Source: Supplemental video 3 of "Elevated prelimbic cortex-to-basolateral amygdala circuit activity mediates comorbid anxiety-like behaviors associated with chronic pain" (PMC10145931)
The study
The authors use a mouse model of neuropathic pain, spared nerve injury (SNI) of a peripheral nerve, and ask how neurons of the prelimbic cortex (PrL) with different projection targets relate to pain sensitivity and anxiety-like behaviour.

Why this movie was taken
It follows the spontaneous activity of PrL neurons that project to the basolateral amygdala (PrL-BLA neurons) in an SNI mouse; other videos show sham mice and another projection group. A retrograde AAV carrying the calcium indicator GCaMP6s (shown in grey, brighter when calcium rises) was injected into the BLA, and the PrL was imaged by in vivo two-photon microscopy through a microprism in a head-fixed awake mouse. Three panels are played side by side: BL (baseline, before surgery), 1W and 2W (1 and 2 weeks after surgery). They are separate sessions sharing one clock, which runs from 00:00 to 04:59 (apparently min:s) over 300 frames. No scale bar is visible.

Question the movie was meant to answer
What is the spontaneous calcium activity of these neurons in each session, and does it differ between sessions?

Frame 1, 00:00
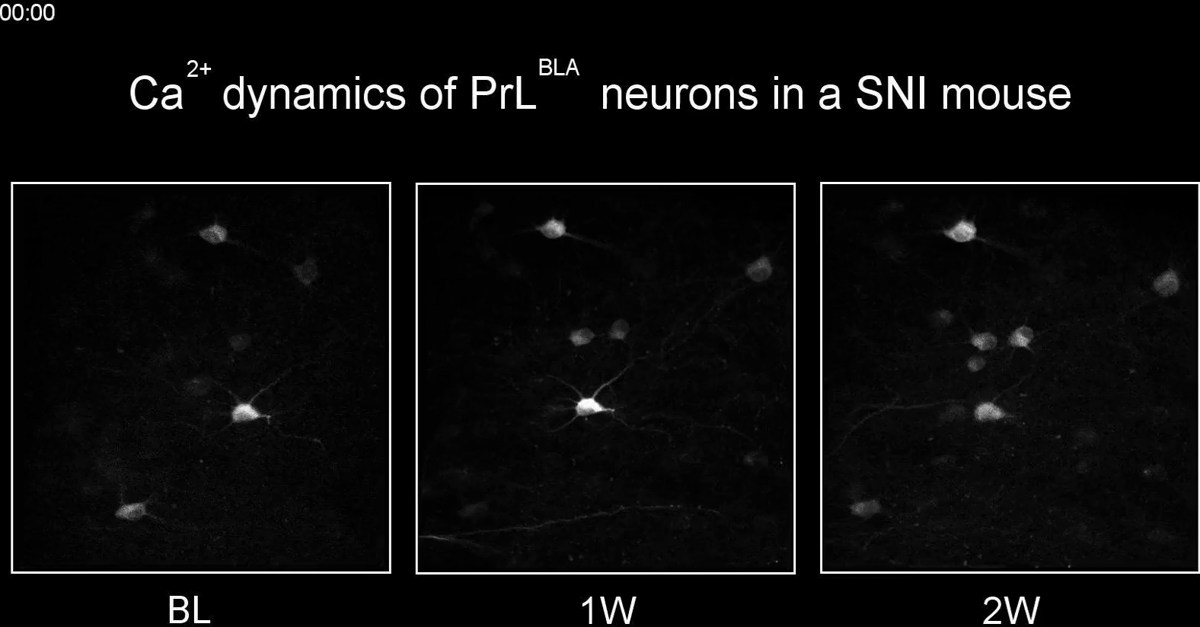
The neurons here are prelimbic cells whose axons reach the basolateral amygdala, where they took up the retrograde virus; that is why only a sparse set is labelled. Such cells are known to be mostly glutamatergic pyramidal neurons that carry prefrontal signals into circuits for threat, pain and anxiety. When they fire, calcium enters through voltage-gated channels and GCaMP6s brightens, then fades over a second or more, so the signal tracks bursts of firing better than single spikes. The experiment asks whether nerve injury shifts this spontaneous activity.

At the start, several somata carry signal in each session, some with a darker centre, as expected for an indicator largely excluded from the nucleus. The recurring arrangement of cells suggests that much the same group was found again each time. One central neuron is bright into its dendrites at baseline and 1 week, probably from elevated calcium; its apparent counterpart at 2 weeks is dimmer, with fainter dendrites. More somata are visible after surgery, but continued indicator expression or a slightly different focal plane could explain that. A single frame cannot separate resting fluorescence from firing, so differences in activity must be judged from transients over time.

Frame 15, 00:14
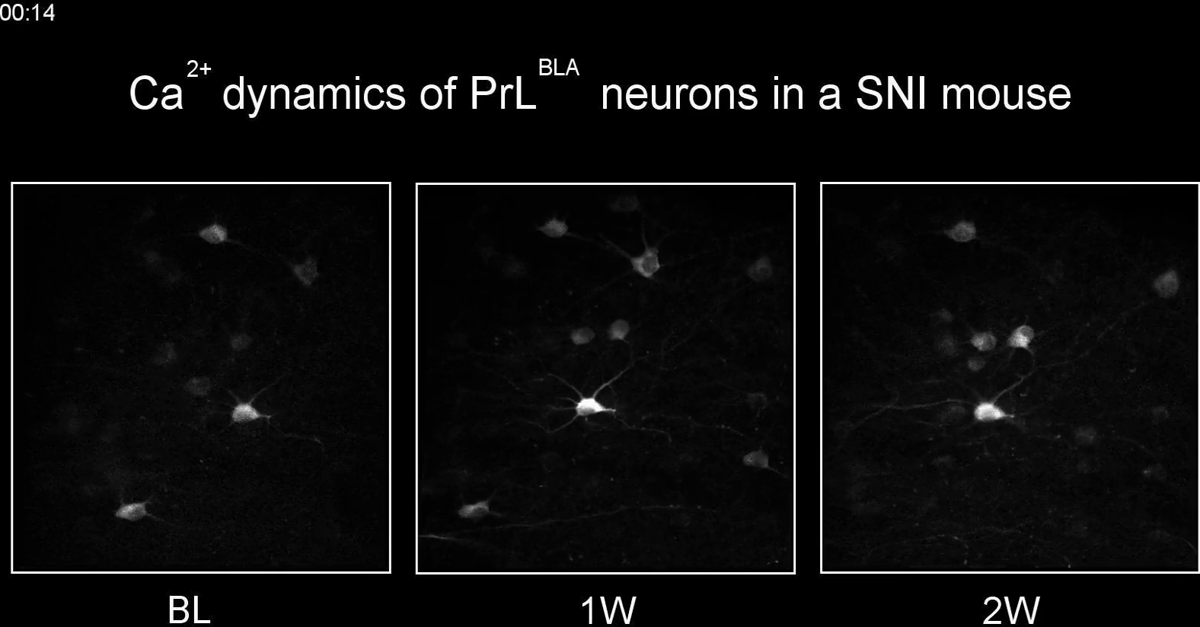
The PrL-BLA neurons are firing in separate bouts rather than as one synchronized group, and the clearest changes are after injury. At 2 weeks, the central neuron brightens into its dendrites within a few seconds, dims by about 00:12, then brightens again by 00:14. This probably reflects repeated bursts, with backpropagating spikes opening dendritic calcium channels. Meanwhile the topmost neuron peaks around 00:02 and fades to about a third, and the cell at the far edge flares briefly around 00:05. Such opposing changes argue against a focus shift affecting the whole field.

At 1 week, a neuron near the top, invisible at first, lights up with its processes from about 00:09; its position matches a faint baseline cell. Over the same seconds the topmost neuron beside it loses more than half its signal, so one bout ends as another begins. The lower cell brightens too, while the central neuron stays bright. At baseline, the lower neuron shows a modest rise and fall and the central one fluctuates modestly.

So the earlier soma count partly reflected which cells were active. Fifteen seconds is too short to establish a difference between sessions.

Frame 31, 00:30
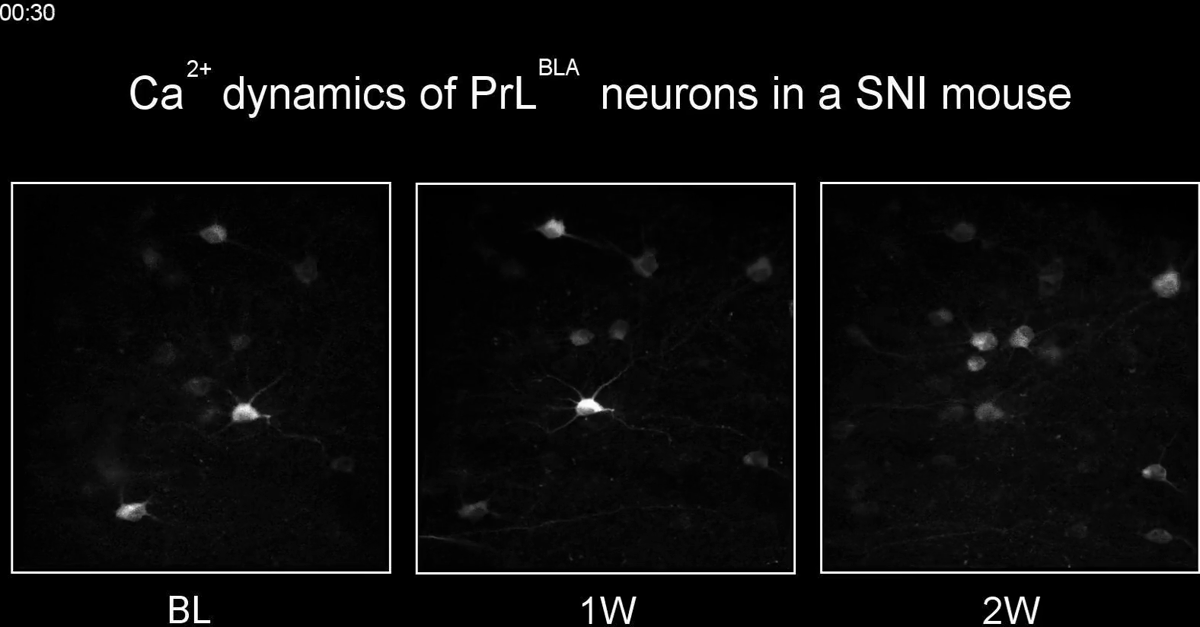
The PrL-BLA neurons at 2 weeks change which cells are active, with one bout ending as others begin; independent firing would explain this without direct signalling between them. The central neuron stays bright until about 00:17, then its soma and dendrites fade within 3–4 s and stay dim, as expected when bursting stops and calcium is pumped out. As it fades, a lower neuron near the edge, barely visible before, lights up by 00:22–00:23 with a process and stays above rest. Another flares only around 00:21–00:22, and the upper edge cell peaks near 00:19 and again at 00:30. Neighbouring somata stay sharp, so a focus shift cannot easily explain all this, though it might add some of the faint new cells.

At 1 week, the central neuron falls to about a third of its signal by 00:17 and recovers by 00:22 as nearby somata stay bright, so its brightness is largely calcium, not just high expression. The topmost neuron brightens from about 00:25. At baseline, the lower neuron brightens, the central one fluctuates modestly, and a soma with a dark nucleus near the edge flashes at 00:19–00:20 and again at 00:28–00:29. Brief transients therefore occur before injury too, although more cells show large ones afterwards in this half minute from one mouse.

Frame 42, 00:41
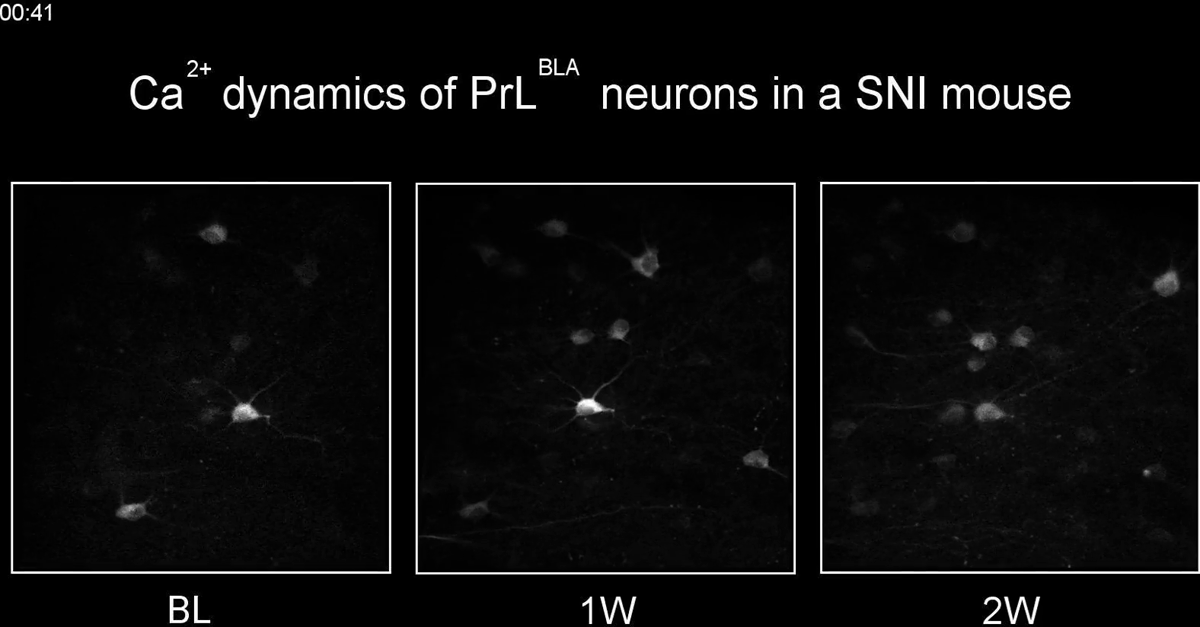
The PrL-BLA neurons keep bursting on separate, overlapping schedules. At 2 weeks, the lower edge neuron peaks with its processes at 00:31 and again, less strongly, at 00:34, then fades to little more than a bright spot by 00:41, as if its bouts ended and calcium was cleared. Two other cells low in the field flare together at 00:33 and fade within about 2 s; a shared input or chance could align them. The central neuron recovers modestly from about 00:36, with faint dendrites, while the upper edge cell dips at 00:33–00:34 and rebounds. Because processes elsewhere sharpen as the lower edge cells fade, a small focus shift may contribute.

At 1 week, the topmost neuron and its neighbour are both bright at 00:34; then the topmost fades and the neighbour stays bright. One of the middle pair brightens from about 00:37, and the lower edge cell by 00:41.

At baseline, the lower neuron dims towards 00:39 while the central and upper cells stay fairly steady, so the larger transients are still in the post-injury sessions.

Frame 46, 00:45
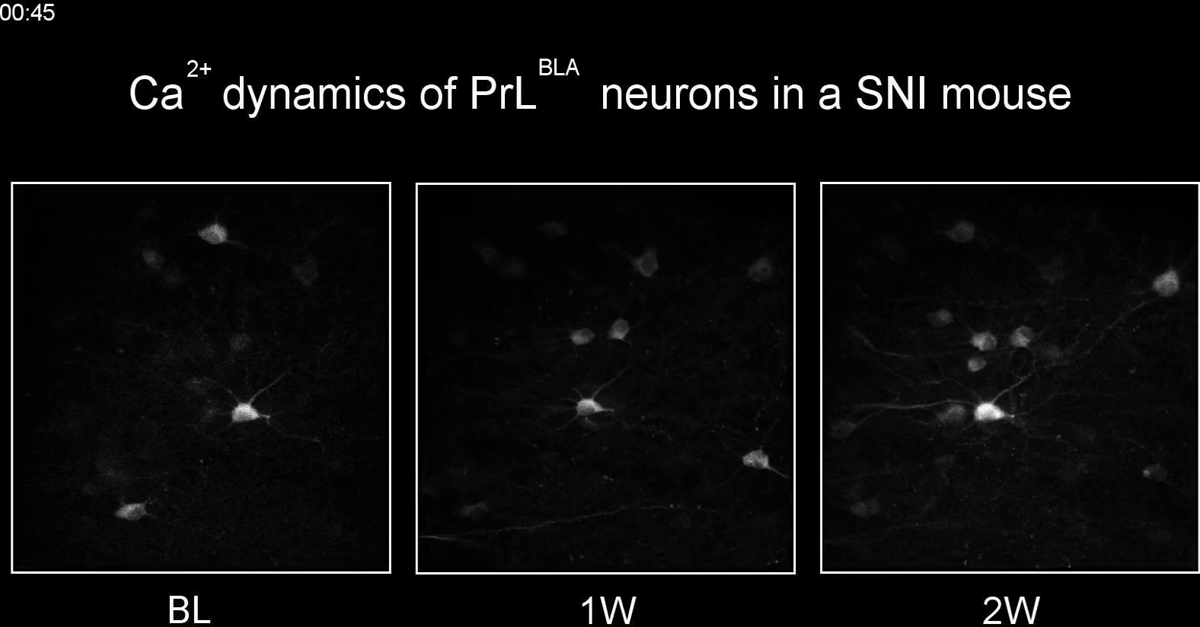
The central PrL-BLA neuron at 2 weeks begins a new, strong bout. Its soma rises slightly at 00:42, jumps by 00:43 and stays bright to 00:45, while thin branches on both sides of the cell become visible with it. A jump within about a second, followed by a plateau, fits a burst of spikes with continued firing, since GCaMP6s would otherwise start to decay. Backpropagating spikes probably carry the calcium rise into the dendrites. The somata just above it barely change, so a focus shift is unlikely to explain the jump; some of the sharper processes I noted earlier may likewise have been dendritic calcium.

At 1 week, the central neuron and the upper neuron's neighbour fade, the latter mostly by 00:43, while the middle pair and lower edge cell hold their signal. This suggests bouts ending in individual cells.

At baseline, a faint upper cell brightens slightly by 00:44–00:45, while the brighter neurons fluctuate only modestly.

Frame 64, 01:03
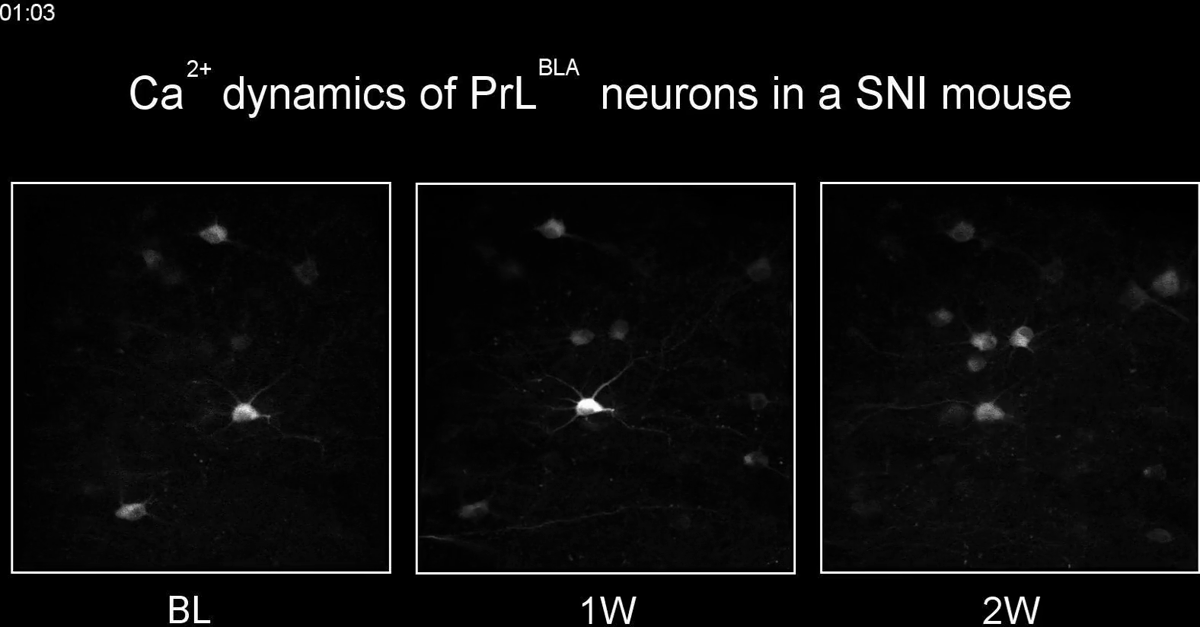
The PrL-BLA neurons continue to burst individually. At 2 weeks, the topmost neuron jumps almost threefold within a second at 00:50, with its processes, then halves over about 5 s and keeps declining, as expected of a burst followed by calcium clearance. One of the pair above the central neuron peaks at 00:51 and is back down within about 3 s. The central neuron briefly loses its finer dendrites at 00:51 while its soma stays fairly bright, fires again by 00:52, peaks with a wide arbor at 00:59–01:00 and falls to about half by 01:03. The pair above stays sharp and the dim soma beside it remains visible, so falling calcium is likelier than a shift of the whole field. A soma and process that appear next to the upper edge cell at 01:03 still leave room for a local tilt.

At 1 week, the lower edge neuron peaks with its processes at 00:48, bursts again at 00:55 and is nearly back to rest by 01:00. The central neuron then builds to a sustained high signal reaching its dendrites; its soma now sits at the top of the display range, so further bursts there could be hidden. The topmost cell, nearly dark until about 00:50, brightens towards 01:03.

At baseline, the upper neuron dips around 00:54–00:58 and recovers, while the central cell fluctuates only modestly.

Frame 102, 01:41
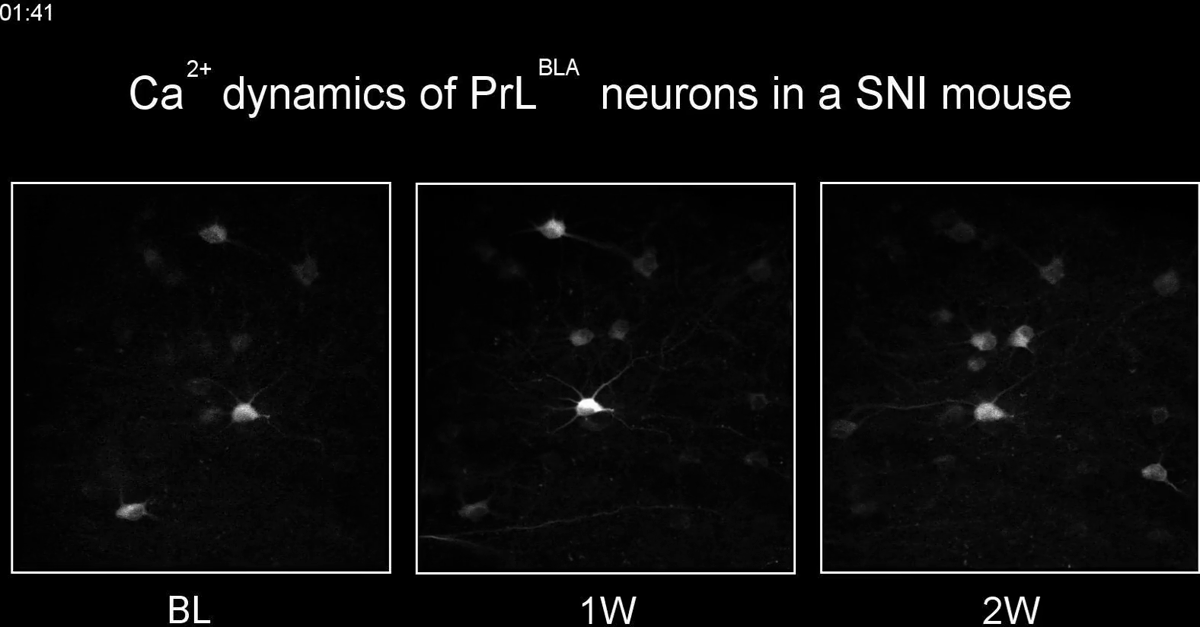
The PrL-BLA neurons at 2 weeks still burst on individual schedules, shown best by the topmost cell. It peaks at 01:08 with fine dendrites lit below it, decays by about two thirds over 8 s, dips at 01:22, fires a smaller bout at 01:24–01:25 and then sinks to a faint outline by about 01:40. The central soma and the pair above it remain visible throughout, so the flares are probably firing bouts. The central neuron itself fluctuates, with dendrites clearest around 01:22 and 01:25.

The lower edge neuron flares for only 2–3 s at 01:21–01:22, rises again around 01:28–01:30, is dim from 01:32 to 01:36 and returns by 01:41. The sharp onset and short duration fit repeated bursts, but faint neighbours that emerge with it mean a small tilt cannot be excluded.

At 1 week, the central neuron stays bright throughout, suggesting sustained firing or high resting signal, with its soma near the limit of the display. The topmost cell climbs to a high level by 01:18–01:25 and then fluctuates. At baseline, the main neurons vary modestly and a faint soma beside the central cell becomes clearer from about 01:12.

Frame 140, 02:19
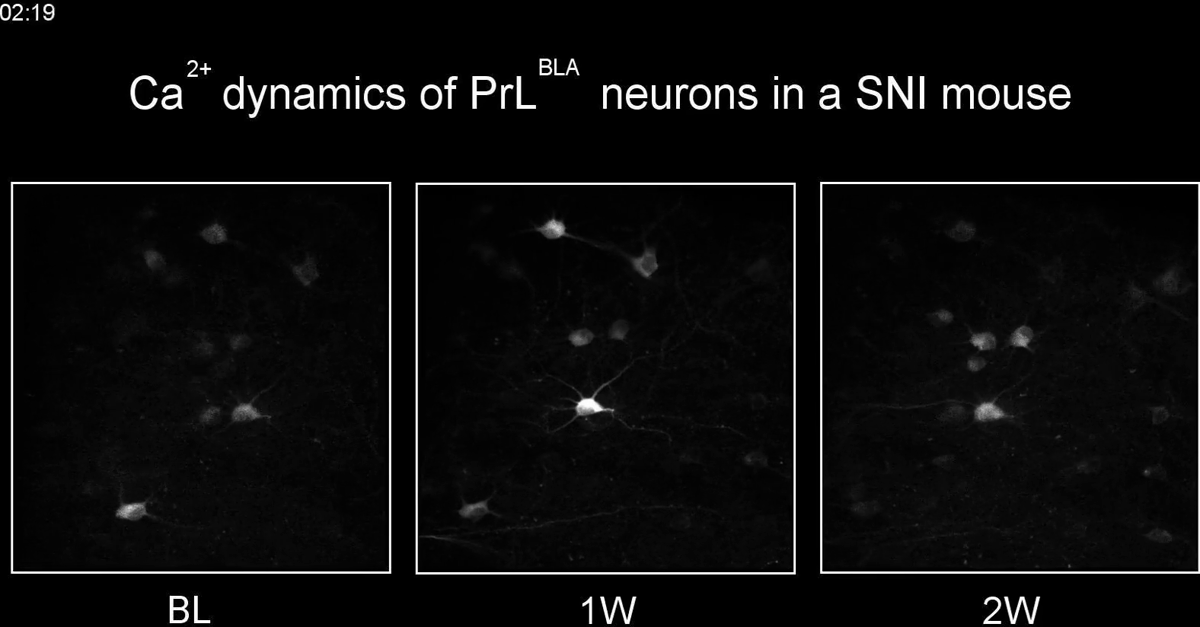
The PrL-BLA neurons at 2 weeks fire several distinct bouts. One of the pair above the central neuron nearly doubles at 01:55, as the lowest edge cell flashes with its processes, and its signal declines over about 6 s. The central neuron then fires at 01:58–02:00 with dendrites spread on all sides, loses most of them by 02:03 and keeps producing smaller rises and falls to 02:19. Since the first two cells peak about 4 s before it, these look like separate events. The upper star-shaped cell, bright at 01:40–01:43, falls in steps to background by 01:56. The lower edge neuron shrinks to a bright spot by 02:07, although the soma just above it persists, which favours calcium decline there. A soma and process that appear near the upper edge at 02:19 suggest some local plane shift.

At 1 week, the central neuron remains bright into its dendrites, while the cell beside the topmost one jumps at 02:02–02:03 and again by 02:17, probably separate bouts.

At baseline, the central neuron holds its signal until about 02:12, then falls to less than half with its dendrites by 02:16, and the upper neuron fades too. The lower neuron stays fairly bright, but a faint upper cell and the soma beside the central neuron grow clearer at the same time, so movement of the focal plane is at least as likely as reduced firing.

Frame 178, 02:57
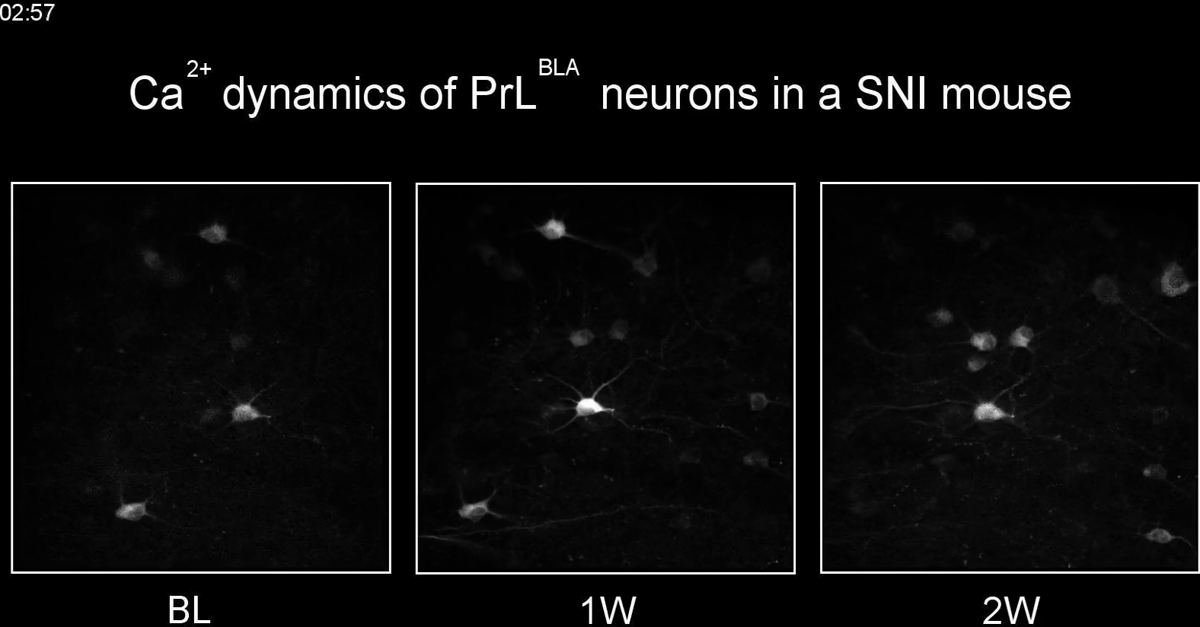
The PrL-BLA neurons at baseline show how far a shifting brain can imitate a change in firing. The central neuron dims further, to about a quarter of its earlier signal, and loses its dendrites by 02:32, then regains signal from about 02:35, with clear dendrites by 02:51. At the dim point its soma looks blurred while an extra soma and a long process appear elsewhere, and the faint cell near the top is lost by 02:30 and stays lost, so the tissue probably moved through the focal plane and only partly returned. The lower neuron peaks at 02:38 and then declines as the central cell recovers, which better fits a bout of its own.

At 1 week, the central and topmost neurons remain bright while the topmost cell's neighbour produces several brief rises, near 02:26, 02:38 and 02:47, before fading.

At 2 weeks, the central neuron fires its strongest bout of this interval at 02:28–02:29, with a wide dendritic arbor, one second after a cell low in the field flashes and decays. It dips near 02:38 and recovers with its branches by 02:57. In between, one of the pair above it and the lower edge neuron both peak around 02:41–02:42. Two upper edge cells emerge in sequence, one by 02:51 and the outer one strongly by 02:57. The group above the central soma stays sharp, so new firing is plausible, though local tilt remains possible.

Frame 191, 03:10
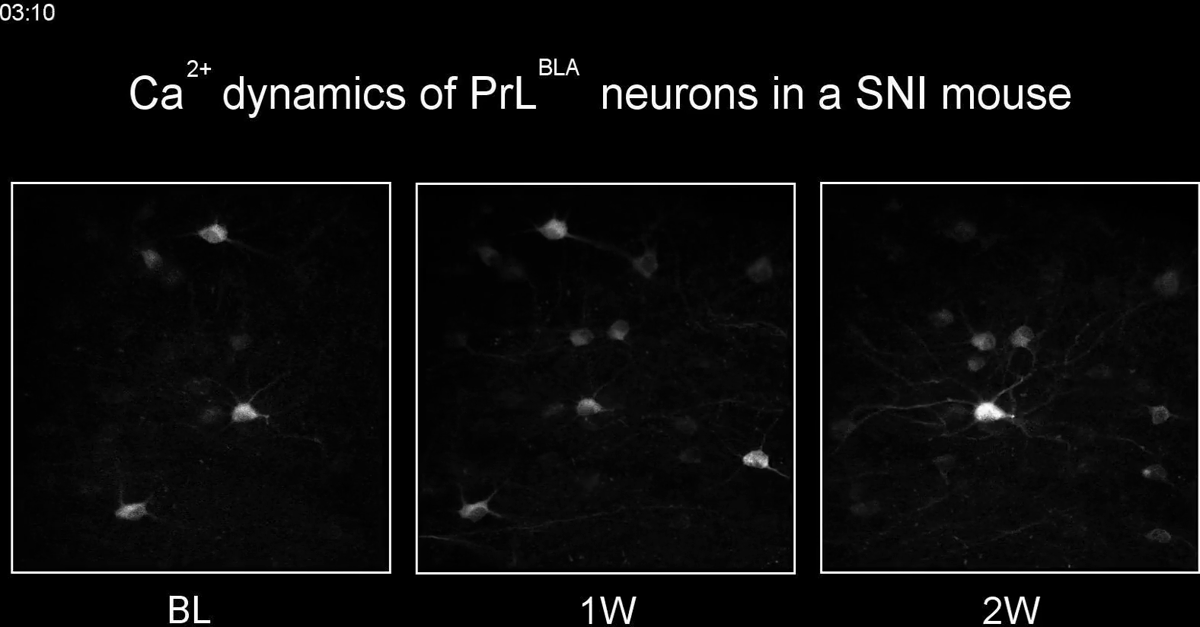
The PrL-BLA neurons change which cells are strongly active in all three sessions. At 2 weeks, the central neuron brightens at 03:04, slips back at 03:06, then climbs to its strongest signal of this interval by 03:10, with branches visible far from the soma. The cells just above it stay sharp, so a renewed burst with dendritic calcium entry is likely. The outer upper edge cell fades within about 4 s, as a short bout would. The lower edge neuron peaks with its processes at 03:06, but the cell below dims around then and returns, so movement may exaggerate this flare.

At 1 week, the central neuron dims from 03:04, partly recovers and is dim without most dendrites by 03:10, while the lower edge neuron builds to a bright peak at 03:09. Several somata not seen before emerge around 03:05, one right beside the central neuron, as an edge cell disappears, so part of the central fade is probably a plane shift; the edge neuron's peak with its processes still looks like a bout of its own.

At baseline, the upper neuron more than doubles between 03:03 and 03:08 while the central one dips and recovers, a clear transient before injury. A long process and an edge soma appear briefly at 03:03–03:05, near where similar structures lie at 1 week. Some of the extra post-surgery cells were therefore probably present already, just out of plane or inactive.

